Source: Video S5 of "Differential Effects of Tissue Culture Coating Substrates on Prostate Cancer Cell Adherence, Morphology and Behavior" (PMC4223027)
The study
The authors culture LNCaP cells, a human prostate cancer line derived from a lymph node metastasis and known for weak attachment to culture surfaces, on uncoated wells or wells pre-coated with poly-L-lysine, poly-L-ornithine, fibronectin, laminin or collagen type IV. They compare attachment, growth, shape, movement and gene expression.

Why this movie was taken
It is one of six time-lapse movies, one per surface, made to follow shape changes and migration. This one shows cells on collagen type IV (from human placenta); the uncoated control and other coatings are in separate movies. Cells were seeded in a coated 6-well plate at 1.58×10^4 cells/cm2 and monitored for 96 h. Single panel, greyscale transmitted light, 20× objective, Zeiss Axio Observer; no fluorescent marker is described. Images were taken every 15 min; the file has about 192 distinct frames, so its steps are probably nearer 30 min. The printed clock (h:min:s) runs from 0 to about 95.5 h. Scale bar 50 µm.

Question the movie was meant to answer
How do the shape, position, movement and arrangement of LNCaP cells on this coating change, if at all, over four days?

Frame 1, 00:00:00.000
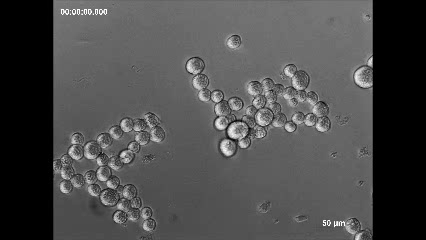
These LNCaP cells have just settled onto collagen IV and have not yet visibly engaged it. Nearly every cell is still a smooth sphere, with no lamella or protrusion, as expected when detachment for seeding has rounded cells up and cortical actomyosin tension holds them that way. Collagen IV is a basement-membrane protein; in other cells, integrins such as α1β1 and α2β1 bind it, cluster, and couple to actin, so that the cell flattens, pulls and crawls. LNCaP cells normally attach weakly but retain E-cadherin, so adhesion to neighbours competes with adhesion to the substrate. The experiment asks which prevails over four days: spreading and dispersal, or clumping.

The cells already touch in branching chains and small groups, with only a few alone. They probably collided while settling or were never fully separated; the contacts are mostly narrow, between round bodies, so strong junctions that flatten cells against each other have not formed. Several larger, strongly outlined cells in the central group seem to sit higher, perhaps resting on neighbours rather than on collagen. The wide range of cell diameters probably reflects differences in cell-cycle stage and ploidy, though some large spheres could be unresolved doublets. A single frame cannot show how firmly any cell is held.

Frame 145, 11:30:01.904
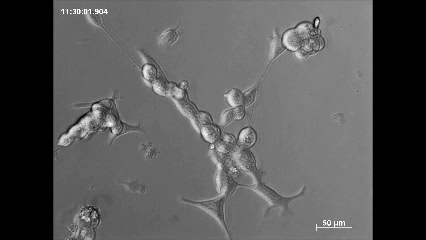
The LNCaP cells have engaged the collagen and begun pulling on both it and each other. A lone cell is already flat at 1 h, while the central group is so loosely held that it pivots between 0.5 and 1 h: its free chain swings round by about 100 µm, whereas the end carrying an early protrusion stays nearly in place. That end then breaks off and rejoins by 2.5 h. Most clustered cells stay round past 3.5 h; a first lamella reaches out beneath the central group by 4 h, and margins spread conspicuously from about 5.5 h. Integrin-triggered actin assembly would drive these lamellae and the long, pointed processes now at the group edges.

Adhesion to neighbours persists, so spreading does not simply disperse the cells. Outward-crawling cells draw the central group into a taut cord with slender bridges, while the left-hand network closes its open loop and compacts, having shed a group that was briefly tethered by a stretched process. Actomyosin tension transmitted through cadherin junctions is the likely cause. Many round cells still ride on spread ones; the bright granular bodies may be dying cells, but this is unproven.

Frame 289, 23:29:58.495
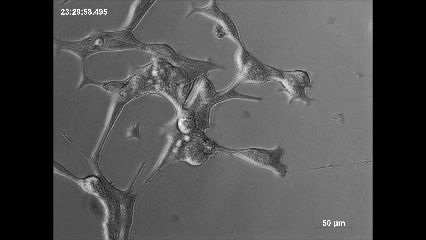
The LNCaP groups are turning from beaded chains into a flattened, tension-bearing network. Most round cells in the cord merge into its smooth outline by about 15.5 h, and the round upper-right cluster spreads, so many were viable late spreaders rather than failed attachers. Collagen adhesion has probably overcome much of their cortical tension, while growing cell contacts blur individual borders.

Spreading joins groups more than it scatters cells. The left cluster reaches the upper end of the cord by about 16-17 h and fuses with it, then cells entering from below link to it through a long process, enclosing open loops. One cell crawls away rightward and draws out a beaded thread about 150 µm long, but by 18.5 h it has slid some 40 µm back toward the group still attached, before leaving view by 21 h. The thread was therefore probably a live, tensed tether, which later persists like a retraction fibre. The cord's lower leg recoils by about 60 µm between 17.5 and 18 h, as expected if an anchor releases under stored actomyosin tension.

By 23.5 h the lower central group has drawn in again beneath a rounded cell. Contraction, mitotic rounding or detachment could explain this; no division is resolved.

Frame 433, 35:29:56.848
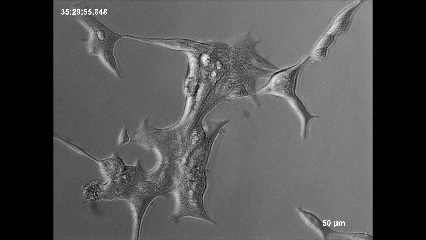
The LNCaP network remodels by breaking weak links and reinforcing others, and some of its cells divide. At 24.5 h the band above the central group holds only flat cells; at 25 h two equal, touching spheres hang from it, and by 25.5 h they have flattened again. On the right-hand chain a single sphere about 28 µm across at 34.5 h is replaced by two spheres of about 22 µm at 35 h, which respread in tandem by 35.5 h. Mitosis with prompt daughter respreading fits both, although no furrow is caught at half-hour steps.

The left loop opens by 25.5 h, and the connection to the lower-left group thins to a strand by 27.5-29.5 h. Meanwhile the central cells bunch into tall, rounded mounds, probably because contractile tension recoils inward when anchors release: a tethered cell still reaching outward at 27 h is drawn back by about 65 µm within half an hour.

That compaction is reversible. By 31.5 h a row of rounded cells bridges the gap to the lower-left group, and by 35.5 h both groups form a broad, flattened sheet with blurred cell borders and concave edges, so collagen adhesion and cadherin contacts have probably been renewed. On the right, two small openings close as cells draw together. A granular, probably dying body clings to the lower-left group.

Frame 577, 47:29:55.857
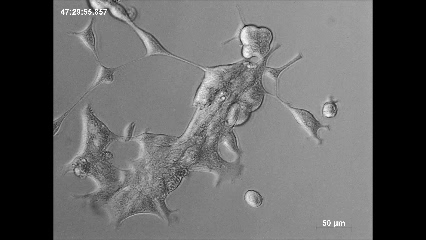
The LNCaP network now gives strong evidence of cell division while it keeps remodelling. In the lower sheet one sphere about 24 µm across at 40.5 h is replaced by two touching spheres of about 17 µm at 41 h, and both flatten by 41.5 h: mitosis with quick daughter respreading. The earlier lower-left opening had sealed by 38.5-39 h; a new one appears beside this site at 41.5 h, widens to about 46 h, and breaches at its upper rim by 47.5 h. A rounding cell probably weakens its contacts there, so that rim tension can open the sheet, though one case cannot prove it.

An exceptionally large sphere, about 42 µm across, rounds up on the upper group by 42.5 h and stays round to 47 h; at 47.5 h two flattening bodies occupy its place. A slow division of a large, perhaps polyploid cell would explain this, though cleavage itself is missed.

The lobed cluster now on the group's top is not born there. Rounded cells of the upper-right chain pull off the collagen by 45 h and move as a clump, which is free at 47 h and docks by 47.5 h. A spread free cell below rounds by 42 h and is still single at 47.5 h, so rounding alone is not proof of mitosis.

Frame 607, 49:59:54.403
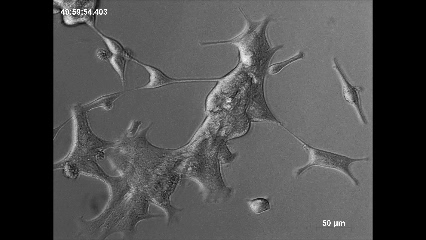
The LNCaP cells are re-engaging collagen, so rounding here is often reversible. The lobed clump that docked atop the group loses its clefts, puts out pointed processes by 49-49.5 h and lies flattened into the group by 50 h. Rounded cells that had lost their hold were thus viable, and they regain adhesion within about 2.5 h of docking. The free cell on the right goes from sphere to long spindle within about 1.5 h, whereas the one below only becomes angular, so adhesion recovers unevenly.

In the central sheet, a sphere at 49 h becomes two-lobed by 49.5 h and is no longer distinct by 50 h. This looks like a division with quick daughter respreading, though another rounded cell lies beside it, so two adjacent cells are possible.

Contacts keep being remade under tension: the right-hand cell crawls outward on a lengthening tether, while the left chain joins the lower-left group's tip, whose opening narrows again.

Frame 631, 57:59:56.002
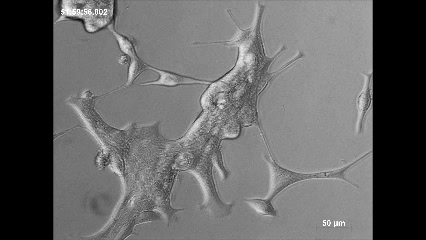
The LNCaP groups are consolidating over these two hours (printed clock 51:59:56): cells pull inward faster than they disperse. The lower-left arm swings toward the central sheet and fuses with it, closing the opening that had repeatedly narrowed and widened. Meanwhile its outer anchors thin to strands and its margin straightens, consistent with actomyosin pulling the edge in as collagen adhesions release. Whether this seal lasts is unknown.

The small free cell beside the upper group joins it by about 51 h. Its outer tip stays pinned while the body is drawn in, so contact with neighbours wins locally over crawling away. The tethered right-hand cell instead reaches toward the lower free cell, which is elongating as it respreads, and they touch by 52 h.

In the lower sheet a sphere appears at 50.5 h, is prominent at 51 h, and has flattened at the margin by 52 h. Mitosis or transient rounding both fit; two daughters are not resolved.

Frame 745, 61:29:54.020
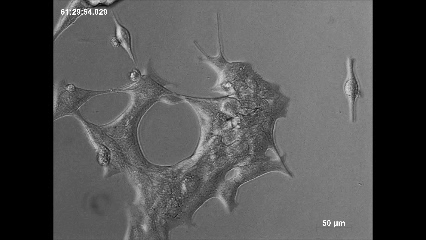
The LNCaP cells first spread and fuse, then a hole opens in the sheet around a rounding cell (printed clock 52-61.5 h). Cells advance into the bay beneath the upper tether by 55-56.5 h, joining the mound and lower cells into one continuous sheet. The right-hand cells become a strut that the group reels in; the opening it encloses shrinks to a slit. The mound itself flattens and extends a broad lamella.

The sheet is unbroken at this site at 59 h. At 59.5 h a cell about 25 µm across has rounded up there, with a small gap beside it; at 60 h a dumbbell of two equal lobes joined by a thin bridge lies alone inside a large opening. Late cytokinesis is the likeliest reading, though one cell stretched between failing anchors could look alike. By 60.5 h only one lobe is distinct, and it spreads into the rim by 61.5 h, as the opening grows to about 5,000 µm². Rounding probably nucleates the hole, and rim tension exceeding local adhesion then widens it, as in tissue dewetting.

Two equal spheres appear together at 55 h by the upper-left mound and flatten side by side by 56.5 h, which fits cell division. The isolated right-hand cell, if the same one throughout, rounds at 54 and again at 59-59.5 h and respreads as a single spindle each time, so these were not productive divisions.

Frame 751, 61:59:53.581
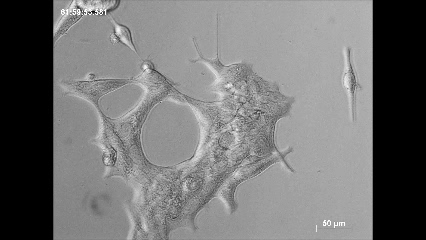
The LNCaP network loses its far left hold on the collagen and recoils, while the large opening stays stable. The left arm, which ran out of view at 61.5 h, now ends in a tapering tip, and its junction around the smaller loop has shifted inward by roughly 30-40 µm. That is quick for crawling over half an hour, so release of an anchor under stored actomyosin tension is more likely. The small round body on the arm travels with it, suggesting that it is a passive passenger.

The big opening is no wider and perhaps slightly narrower, so rim tension and adhesion now seem near balance, rather than driving continued dewetting. On the right, cells seal the remaining slit and the small gap near the strut, and a process now extends across the strut's tip.

The isolated cell's lower end stays pinned while its upper end lengthens and its body shifts the same way, consistent with polarised protrusion. No division is resolved.

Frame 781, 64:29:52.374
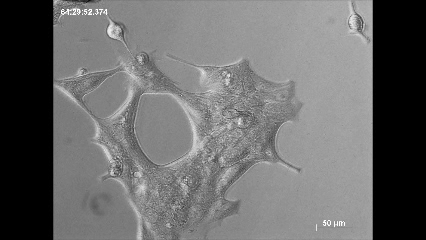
The LNCaP group holds its large opening while cells around it pull, re-anchor and spread. The opening keeps about the same width but lengthens slightly and becomes angular, with a straight upper edge. This probably shows tension shared unevenly between discrete anchors rather than renewed dewetting. The left arm's recoil was temporary: it reaches outward again to the edge of view by 64.5 h. On the right, fresh lamellae spread between concave edges as the strut merges into the sheet, and the upper group's fine tethers give way to one process.

The isolated cell's lower end releases by 62.5 h and its body lands as a sphere near its former upper tip, about 45 µm away. It then advances and grows processes at both ends, still single. This is crawling by extension and tail recoil, not division.

A large sphere in the upper sheet at 62.5 h is gone by 63 h. Mitosis is possible, but daughters are unresolved.

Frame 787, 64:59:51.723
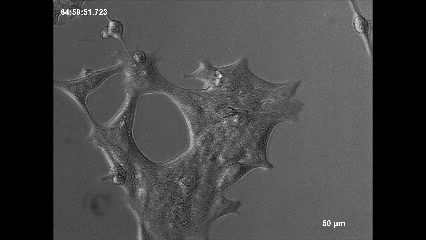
The LNCaP group gives up two long holds on the collagen while its right-hand edge keeps protruding. The process at the lower right shortens to a point, its tip roughly 35 µm closer to the sheet, and the bay above it deepens. The upper group's single long process is replaced by two short points. Adhesion release followed by actomyosin-driven recoil would explain both, though tip detachment and steady retraction cannot be separated here. Between these sites, the two thin lamellae hold about the same reach while a cleft deepens between them, suggesting that neighbouring leader cells pull in different directions.

The large opening rounds again at its upper edge with little change in size, so the angular shape was temporary and tension along the rim has probably evened out. The isolated cell extends its lower process along the field edge, still single and spindle-shaped.

The tethered upper-left cell still carries the small granular body that has ridden beside it throughout recent hours, apart from half an hour when the cell hid it. A fragment or dying cell being carried passively fits better than a new division product.

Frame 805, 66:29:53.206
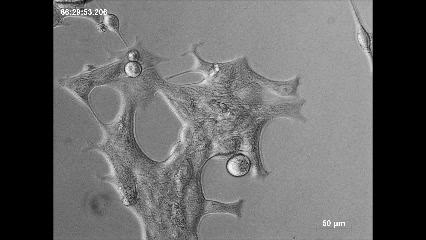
Several LNCaP cells round up while their neighbours keep spreading, which suggests a run of cell divisions within the sheet. The flattened cell spanning the right-hand margin becomes a large, smooth sphere by 65.5 h and stays round through 66.5 h. Its withdrawal leaves a deep bay, but the process beside it stays anchored and the sphere remains against the sheet. Mitotic rounding fits best, since cells then dismantle most adhesions and raise cortical tension; detachment is possible, and no cleavage is seen. A second sphere appears by 66 h beside the small one atop the upper-left group. The small one was already there, so the pair is not a fresh division.

A third sphere, on the large opening's rim at 66 h, gives way to two low bulges by 66.5 h: daughters respreading, or one cell flattening unevenly. Thin lamellae meanwhile narrow the opening's upper end, so adhesion now gains on rim tension there. The upper group's process re-extends to bridge toward the upper-left cells, while the left arm recoils slightly. The small body beside the tethered cell looks granular, favouring a fragment or dying cell.

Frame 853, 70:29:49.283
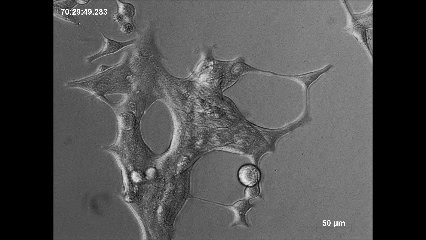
The LNCaP sheet contracts at its centre while its edge cells hold or extend, converting broad lamellae into thin cables. On the right, two neighbouring processes join at their tips by 67 h. The opening they enclose then widens steadily to 70.5 h as the sheet draws away and the upper tip reaches outward, so opposing traction and actomyosin contraction probably stretch the linking cells. The older central opening and left loop narrow meanwhile. Below, a process thins to a thread, leaving a star-shaped cell pinned to collagen and newly linked to the lower-right cells.

Division also continues. In the lower left of the sheet one sphere about 26 µm across at 70 h is replaced at 70.5 h by two equal bodies of about 18 µm, as expected of mitosis with cytokinesis between the frames. A sphere on the bay's rim at 67 h is two-lobed at 67.5 h and indistinct by 68 h, which also fits division and daughter respreading. The large sphere beside it has stayed round for about 5 h; ordinary mitosis now looks less likely than mitotic delay or failed adhesion.

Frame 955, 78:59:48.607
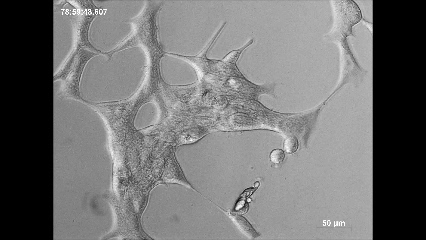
One LNCaP cell, probably the long-rounded one, appears to die while the network around it extends. The large sphere persists to 72.5 h, about 7 h after it rounded, and has become a lobed, elongated chain with its neighbours by 73 h; bubbling fragments occupy this site at 74.5 h and shrink to a compact, refractile corpse. Apoptosis after prolonged mitotic arrest or a failed division fits, though which chain member died is uncertain. Another cell at the same end divides instead: a single sphere about 27 µm across at 78.5 h gives two of about 20 µm at 79 h, just as the strut parts there. Cleavage itself falls between frames.

The right-hand process meets the upper-right group by 77.5 h just as its stretched upper link is lost, so one anchor replaces another. At the left, a new gap widens quickly to 74.5 h, and incoming upper-left cells fuse around it, while the upper group encloses another bay. The central opening keeps narrowing, with small fluctuations. A large sphere at the lower rim, round from 74 to 75.5 h, respreads into a pointed lamella, with no daughters resolved.

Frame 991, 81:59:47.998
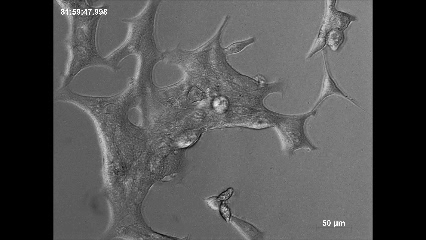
The LNCaP sheet switches back towards spreading, filling its gaps while cutting some outlying links. Cells above the left opening spread down into it and flatten it, and cells around the small central opening narrow it steadily. Along the upper edge, the thin tether broadens into a continuous band by 82 h and lamellae web the base of the left finger, so collagen adhesion now outpaces rim contraction here.

Of the two spheres at the sheet's right end, only one remains distinct at 79.5 h, and it flattens into a pointed foot by 80 h. The cell there was viable, consistent with a respreading daughter, but the other may have merged or floated off.

The thread to the lower cell is lost by about 81.5 h, and its sheet-side point becomes a broad lamella. The granular remains stay attached to that cell. On the right, the linking cell becomes three-pointed, held under opposing pulls. Of the cells bulging along the lower rim at 81 h, one flattens while the other stays rounded; by 82 h a distinct sphere stands in the central sheet, possibly entering mitosis, with no cleavage seen.

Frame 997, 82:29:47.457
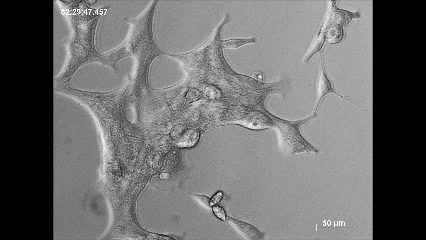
Cells in the LNCaP sheet round or thicken at several sites while the free edges keep remodelling. The sphere in the central sheet is replaced by a lower, rounded body close by, beside a second outlined one. That neighbour was already faintly visible at 82 h, so the pair is not good evidence of division; the sphere may simply have shifted and begun to respread. On the lower rim, the single bulge becomes two adjoining rounded bodies. Cytokinesis is possible, but a neighbour rounding up would look the same, and no furrow is caught. Another rim cell thickens near the right-hand foot.

The broadening along the upper edge did not last: that band thins to a tether and its opening widens, so contraction regains the advantage locally. The small central opening still narrows. Below, the free cell sends a pointed process toward the sheet's lamella without reaching it, carrying the granular remains along. The right-hand linking cell slims into a spindle, probably stretched between its anchors.

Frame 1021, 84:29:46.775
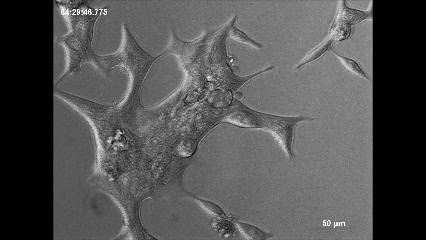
The LNCaP sheet loses two outer holds and recoils into a more compact shape. The link between the right-hand foot and the upper-right group breaks by 83 h; the linking cell stays with that group as a spindle. The upper finger, which had run out of view, shortens into a pointed stump by 84-84.5 h, and the opening beside it grows and tilts. Anchor release under actomyosin tension fits both. The small central opening seals, and the free lower cell's process meets the sheet's lamella, so spreading continues locally.

A smooth sphere rises on the right margin by 83 h, stays round at 83.5 h and is subsiding by 84 h. Brief mitosis with respreading is possible, but only small blebs or fragments remain distinct there, and no daughters are resolved. A bubbling granular cluster appears in the left sheet at 84 h and persists, probably a dying cell. The paired bodies on the lower rim become one bulge, weakening the earlier suggestion of cytokinesis, while a large rounded cell becomes sharply outlined in the central sheet by 84.5 h.

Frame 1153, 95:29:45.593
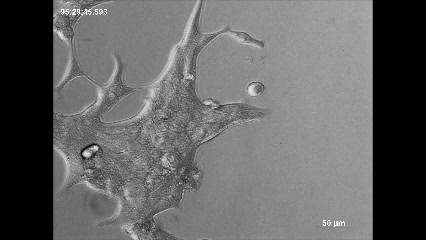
By 95.5 h the LNCaP cells have consolidated into one broad, flattened sheet that still pulls on a few anchors. The outlined round cells in its centre blend in by 88 h, so they were probably viable. The bubbling cluster instead condenses by about 86 h into two refractile bodies that never respread, strengthening the case for apoptosis; they then ride passively on the sheet. Division probably continues as well: one rounded cell in the central sheet at 89 h is replaced by two smaller spheres at 89.5 h, which flatten by 90 h.

Contraction gathers outlying cells. The right foot shortens and its two points become one by 88.5-89 h. The lower chain holds to 91 h, then at 91.5 h rounded cells sit against the sheet where it attached, and its granular remains later adhere there, consistent with anchor release and recoil. Meanwhile the left arm broadens and the upper finger sharpens into a long process.

The right-hand spindle, still stretched at 91.5 h, is gone by 92 h, and a lone sphere sits near its former tip to the end: probably that cell rounded up after losing its hold, or in mitosis, but not visibly dividing in 3.5 h.

Over four days on collagen IV the cells spread and crawl, but cohesion and contraction prevail over scattering.

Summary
These LNCaP cells behave as a cohesive, contractile tissue that crawls on collagen IV. Adhesion lets cells flatten and protrude, while cell-cell contacts and probably actomyosin tension keep them together.

At 0 h nearly all are spheres in chains and clusters, held so loosely that the central group pivots between 0.5 and 1 h. A lone cell is flat by 1 h, a first lamella leaves the central group by 4 h, and cluster edges spread conspicuously from about 5.5 h. By 23.5 h the beaded chains have become smooth-edged cords with pointed anchors, and by 35.5 h a flattened sheet. Links then repeatedly form, stretch and break. The sheet opens around a rounding cell between 59.5 and 60 h, the hole reaches about 5,000 µm² by 61.5 h and holds through about 65 h, then narrows and has sealed by 84.5 h. By 95.5 h one broad sheet dominates, with a few long processes and a lone sphere. Single spheres are replaced by two smaller ones within half an hour at several sites (34.5-35, 40.5-41, 70-70.5, 78.5-79 and 89-89.5 h), so cells almost certainly divide although furrows fall between frames; at least two probably die.

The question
The movie answers descriptively and clearly that shape, position, movement and arrangement all change. Spheres (0 h) become flattened, pointed or spindle-shaped cells (47.5 h); chains become a perforated sheet (64.5 h), a cable-linked network (79 h) and a consolidated sheet (95.5 h). Much of the movement is collective, with protrusion followed by recoil of up to about 65 µm in half an hour; isolated cells also crawl, including one that alternates between spindle and sphere (61.5–64.5 h), but lasting dispersal is rare. Whether the coating matters stays open. The companion uncoated field also forms pointed and spindle cells by 12 h, then networks, and sheets with rounded openings by about 82–96 h, so these features do not need collagen IV. Its cells began more scattered and kept more separate processes, but with one field each and different starting clumping, this cannot be credited to the coating.

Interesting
1. Holes open where cells have just rounded up. At 40.5–41.5 h a sphere becomes two and an opening appears beside them; at 59.5–60 h a cell rounds and a dumbbell, probably in cytokinesis, is left inside a new hole. Mitotic cells round by actomyosin contraction and hydrostatic pressure (PMC4696517), so rounding may loosen the sheet and rim tension then widen the gap, as in dewetting. Moderately sure of the sequence, less of the cause. Test by blocking mitosis, adding blebbistatin, and traction-force microscopy with a nuclear marker.

2. A sphere stays round from 65.5 to 72.5 h, and a cell at that site fragments by 74.5 h, whereas a 42 µm sphere round from 42.5 to 47 h gives two flattening bodies. Mitosis may be slow in large, perhaps polyploid cells and sometimes end in apoptosis; confidence is low to moderate because identity is lost in a chain. Test with H2B-fluorescent protein and a caspase-3/7 reporter, following many cells.

3. The lone cell spreads hours before most clustered cells, but this rests on one cell, and in the uncoated field several isolated cells stay round to about 10 h while clustered ones spread. Contact therefore need not delay spreading; direct access to collagen might speed it. Low confidence. Test by seeding single cells and defined clusters on both surfaces, with and without E-cadherin blocking, while imaging paxillin.

